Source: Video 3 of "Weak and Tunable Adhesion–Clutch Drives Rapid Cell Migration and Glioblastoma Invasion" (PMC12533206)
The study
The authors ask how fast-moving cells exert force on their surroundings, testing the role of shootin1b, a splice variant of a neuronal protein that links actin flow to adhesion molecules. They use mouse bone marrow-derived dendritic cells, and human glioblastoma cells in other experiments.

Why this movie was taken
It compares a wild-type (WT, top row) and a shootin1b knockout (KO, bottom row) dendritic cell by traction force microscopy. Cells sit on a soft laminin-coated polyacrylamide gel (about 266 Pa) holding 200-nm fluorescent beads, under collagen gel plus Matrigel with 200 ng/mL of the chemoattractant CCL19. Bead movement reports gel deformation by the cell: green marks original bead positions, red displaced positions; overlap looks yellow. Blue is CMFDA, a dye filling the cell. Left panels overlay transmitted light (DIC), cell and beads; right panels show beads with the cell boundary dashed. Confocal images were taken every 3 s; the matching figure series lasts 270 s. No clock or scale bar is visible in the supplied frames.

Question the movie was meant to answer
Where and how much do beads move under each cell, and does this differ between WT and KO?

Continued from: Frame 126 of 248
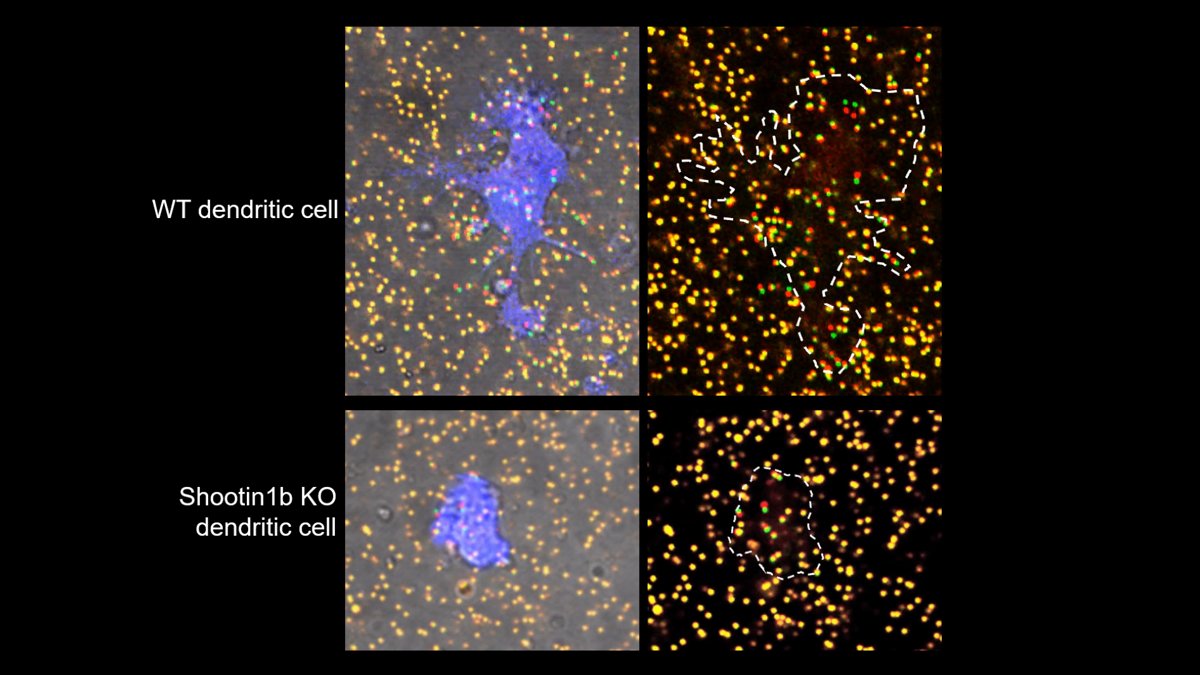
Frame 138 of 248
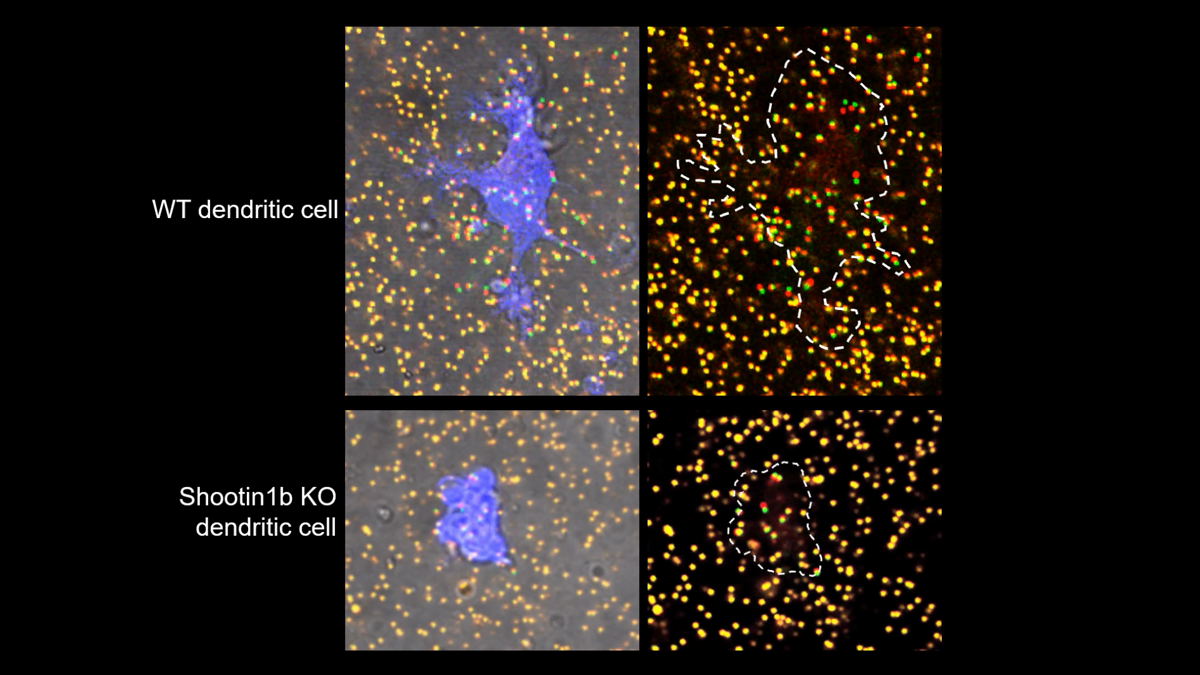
The WT cell is pushing a narrow new front while giving up its earlier grip on one side. The fringed upper lobe extends steadily into a narrow, branched protrusion as the body's right edge draws inward, so the cell lengthens along one axis instead of fanning out. The bead cluster at that edge relaxes as the membrane pulls away: all but one of its clear pairs return to near overlap, and the remaining pair lies closer together. Those front contacts have probably detached. Beads under the narrow protrusion shift only slightly toward the body, so the new front pulls weakly so far.

The rounded lower end shrinks into a ragged, dye-poor remnant with a thin tail, and its bead pairs come nearer to overlap. Pairs beside the stalk and along the thin right-hand process remain separated, and those beneath the rear body stay shifted toward the front, so rear release is selective.

The KO cell pushes out smooth, rounded lobes at its upper end, possibly pressure-driven blebs, though actin is unlabelled. Its few bead pairs barely change: active shape change still brings no broad traction.

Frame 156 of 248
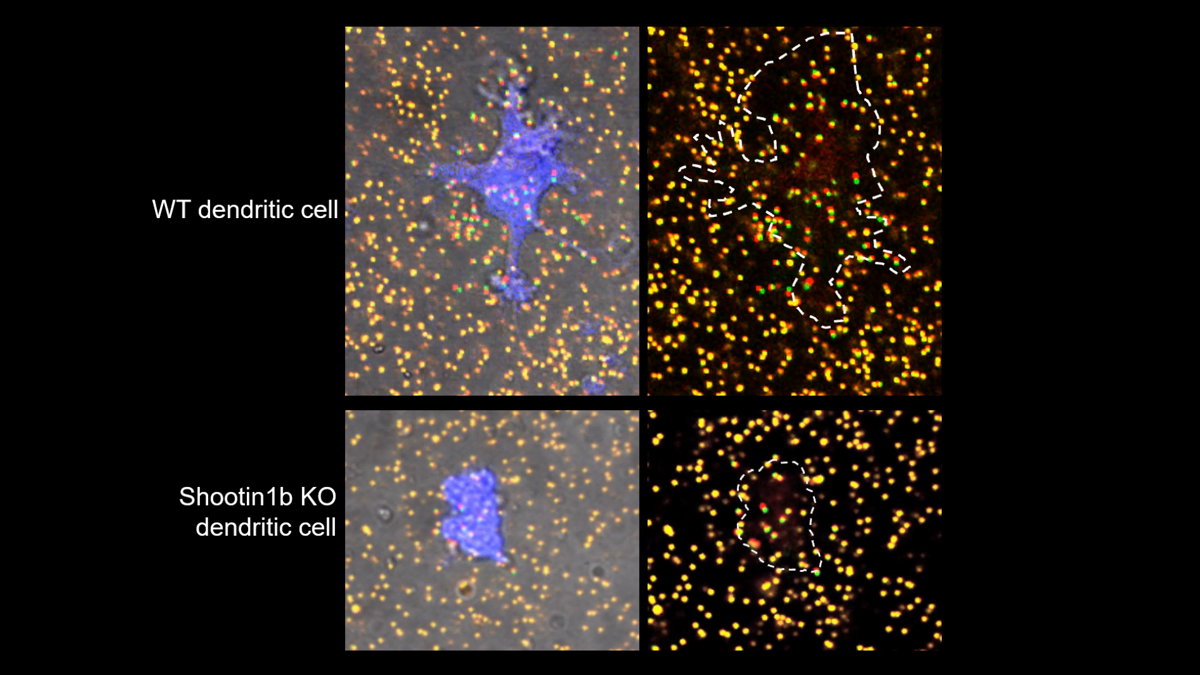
The WT cell is broadening its front again while continuing to haul in its rear. Dye-poor ridges build up beside the upper neck, then CMFDA enters them abruptly near the end of the interval, forming a ruffled lobe with a short side spur. Actin-rich folds probably formed first and cytoplasm followed. This reverses the one-axis lengthening of my last note, although the upper protrusion still carries a narrow, fringed tip farther out.

Front grip is also being redistributed. The last clear pair of the older cluster beside the neck closes up, while small separations appear farther along the upper protrusion, so some contacts probably unload as newer ones engage. Behind, the lower knob loses its tail and shrinks toward the body, and displaced beads persist beside it. Beads beneath the rear body and along the lower-left flank stay shifted toward the front, so the rear is still pulling on the gel as it is hauled in.

The KO cell flattens its rounded upper lobes and narrows slightly. Their brief life suits blebs, but short ruffles remain possible. Its few displaced beads hardly change.

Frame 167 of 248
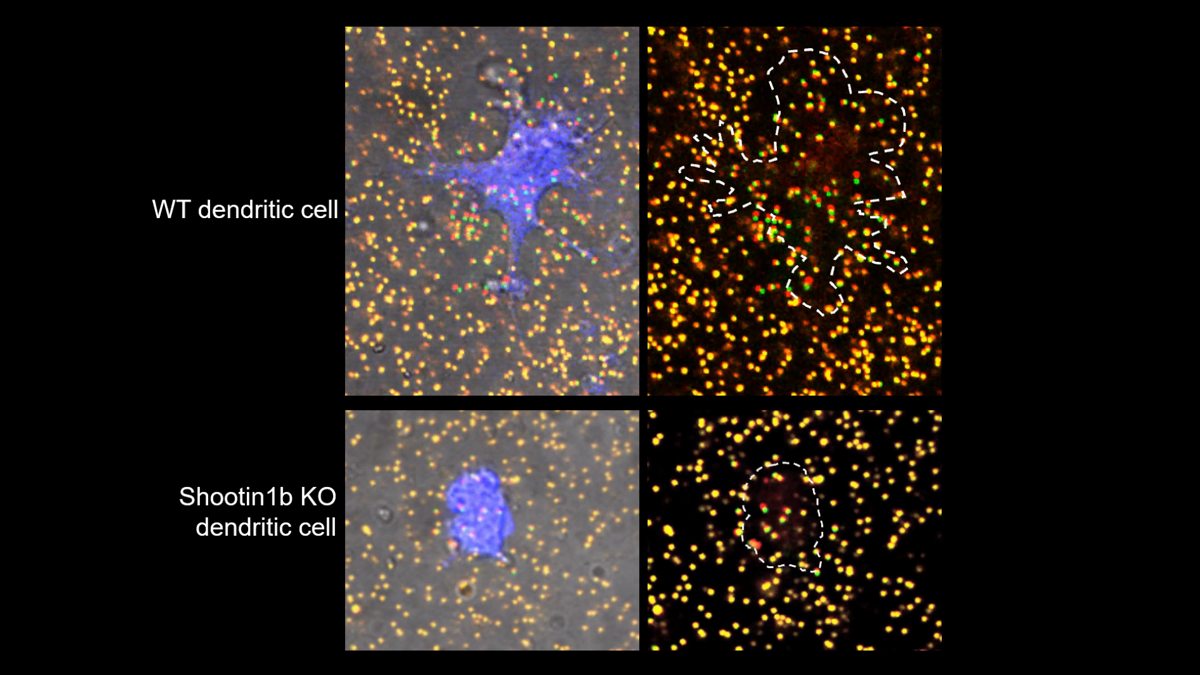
The WT cell is switching fronts: it abandons the narrow upper protrusion and commits its cytoplasm to the ruffled lobe beside it. CMFDA drains from the upper neck first, leaving a curled, dye-poor remnant that draws back. Meanwhile the lobe fills and spreads sideways as a ridged fan with spiky extensions, and the upper-left branch lengthens slightly. Competition for actin assembly or cytoplasm could explain this exchange, so the long upper protrusion was probably an exploratory front.

The rear pulls harder during the switch. Beads beneath the rear body and in the cluster along the lower-left flank separate further, with the displaced beads toward the front, although the dye-filled body no longer covers that cluster. At the front, pairs stay slightly separated along the emptied neck, so its contacts still load the gel. Most beads at the new lobe's outer edge overlap, but one or two just ahead of its dye are already displaced toward the body. Thin, dye-poor membrane may be gripping there, or strain may be spreading through the gel. The lower knob shrinks and loses dye, yet displaced beads persist beside it.

The KO cell rounds up and lifts its lower end, leaving a small lower-right spur. Its few displaced beads hardly change, so reshaping still adds no visible strain.

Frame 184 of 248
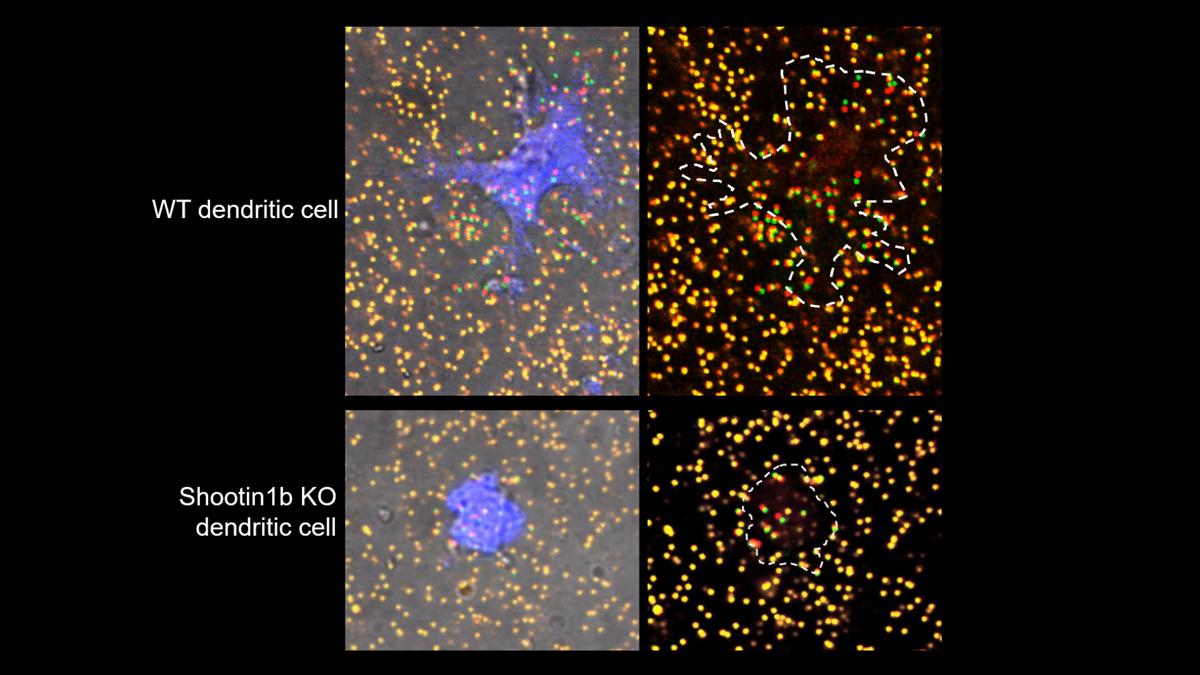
The WT cell now clearly loads the gel beneath the front it chose. The lobe first spreads sideways, then extends upward as a broad fan, and its lower-right flank gains a fringed skirt, consistent with renewed actin assembly. Separated bead pairs multiply under the fan's upper edge, where most beads overlapped before, and in the clearest pairs the displaced bead lies nearer the body. Newly adhered membrane is probably coupling to rearward actin flow, as a shootin1b clutch could allow. These pairs open as the fan arrives or slightly ahead of its dye-filled part, so force and extension advance almost together.

Behind the fan, the abandoned neck shrinks to dye-poor folds. Late in the interval the rear stalk becomes a ragged taper, and its link to the lower knob fades. Beads around the knob stay displaced, so some thin connection probably still carries tension. Beads beneath the rear body and along the lower-left flank remain shifted toward the front, opposite to those under the fan.

The KO cell widens into a rounded right-hand bulge while its lower-right spur loses dye. Its few displaced beads barely change, so spreading alone again adds no broad traction.

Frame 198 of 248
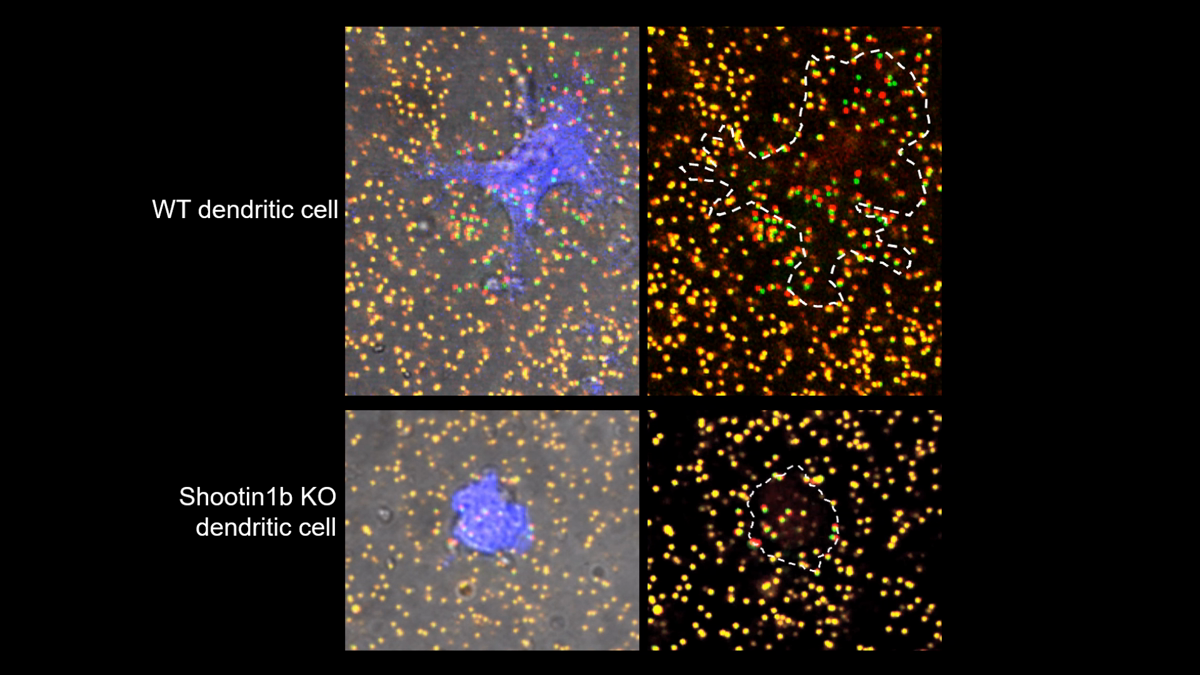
The WT cell is strengthening its pull beneath the front it chose. The fan's outline advances outward at its upper right and along its right flank while its left edge draws in, so growth is becoming more directed. Under the upper part of the fan, more bead pairs separate over the interval and the clear ones move farther apart, with displaced beads still toward the body. Many lie beneath thin, dye-poor membrane ahead of the CMFDA-rich cytoplasm. Rearward actin flow coupled to adhesions, with shootin1b as a candidate clutch, is therefore a likelier source than squeezing by the cell body.

Beads beneath the rear body shift further in the opposite direction, toward the front, so the two ends pull the gel toward a point between them. The rear stalk narrows slightly and its knob keeps fading, yet nearby beads stay displaced. The cell is therefore tensioned between front and rear, with more of the strain now under the fan.

The KO cell raises an upper lobe and extends a lower-right bulge. Central bead pairs move closer together, while a small separation appears at the right edge. This qualifies my last note: its spreading can add strain, but only weakly and locally.

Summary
Migrating dendritic cells extend membrane by actin assembly. To gain traction, they must couple rearward actin flow to adhesions, a role proposed for shootin1b, which does this in migrating neurons through cortactin and L1-CAM [PMC7490296]. Times are frame numbers. The opening image is held through frame 49 and the last from about frame 198; between them a frame is worth roughly 1.8 s if images were 3 s apart.

The WT cell grew a broad front (frames 50-103), and beads beneath its upper edge were pulled toward the body from about frame 95. A lower process pulled hardest at frames 90-103, then let go progressively, mostly by frame 132. As it released, beads beneath the rear body and lower-left flank began shifting toward the front (from about frames 108-126), increasingly so to the end. The cell lost some front grip while trying a narrow protrusion (frame 138), abandoned it for a neighbouring lobe (frames 156-167), then loaded the gel beneath that new front (frames 167-198).

The KO cell stayed compact. It made short-lived points, bulges and rounded lobes and moved about a third as far as the WT cell, if the rows share a scale, mainly toward its upper end (frames 72-138), with only a few displaced beads. Actin, myosin and adhesions were unlabelled, so these mechanisms are inferred.

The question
Largely answered for these two cells. Under the WT cell many beads move: around the lower process (frames 81-113), under each front (frames 95-126 and 167-198) and beneath the rear body (frame 113 onward). Front beads move back and rear beads forward, so the cell pulls the gel inward from both ends. The share of the field with clear displacement rises from about 4% to 16%. Around the KO cell it is about 2% at the start and below 1% at the later frames measured; a few beads under its body still shift. The WT dye-filled area is only about twice the KO's, so contact area alone is unlikely to explain the gap. The study's Video 4 agrees: a control cell displaces many beads and a shootin1 dominant-negative cell almost none. The movie gives no force values, and one cell per genotype cannot show how general this is. More cells and rescue are needed.

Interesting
1. Traction closely accompanies protrusion. At the first front, beads move within roughly 10 s of membrane arriving (frames 89-95); at the second, some move just ahead of the dye (frames 162-167). In the WT row the bead panel trails the cell overlay by about 7 frames, which would create a false delay if the panels were compared. Moderately sure. Test: image actin flow, adhesions, membrane and beads together, with and without shootin1b.

2. The rear takes up load as the tether lets go. Beads on the lower-left flank are nearly undisplaced at frame 103, then separate toward the cell front while the dye-filled body moves off them. Because this strain grows, incomplete gel recovery cannot explain it; thin attached membrane or strain spreading from the body could. Sure of the rise, unsure of its cause. Test: label the membrane and inhibit myosin II.

3. The KO cell makes rounded, brief lobes (frames 138-156). Weak coupling could favour pressure-driven blebs over adhesive protrusions. Low confidence, as WT blebbing was not compared. Test: image cortical actin and membrane across many cells and restore shootin1b.

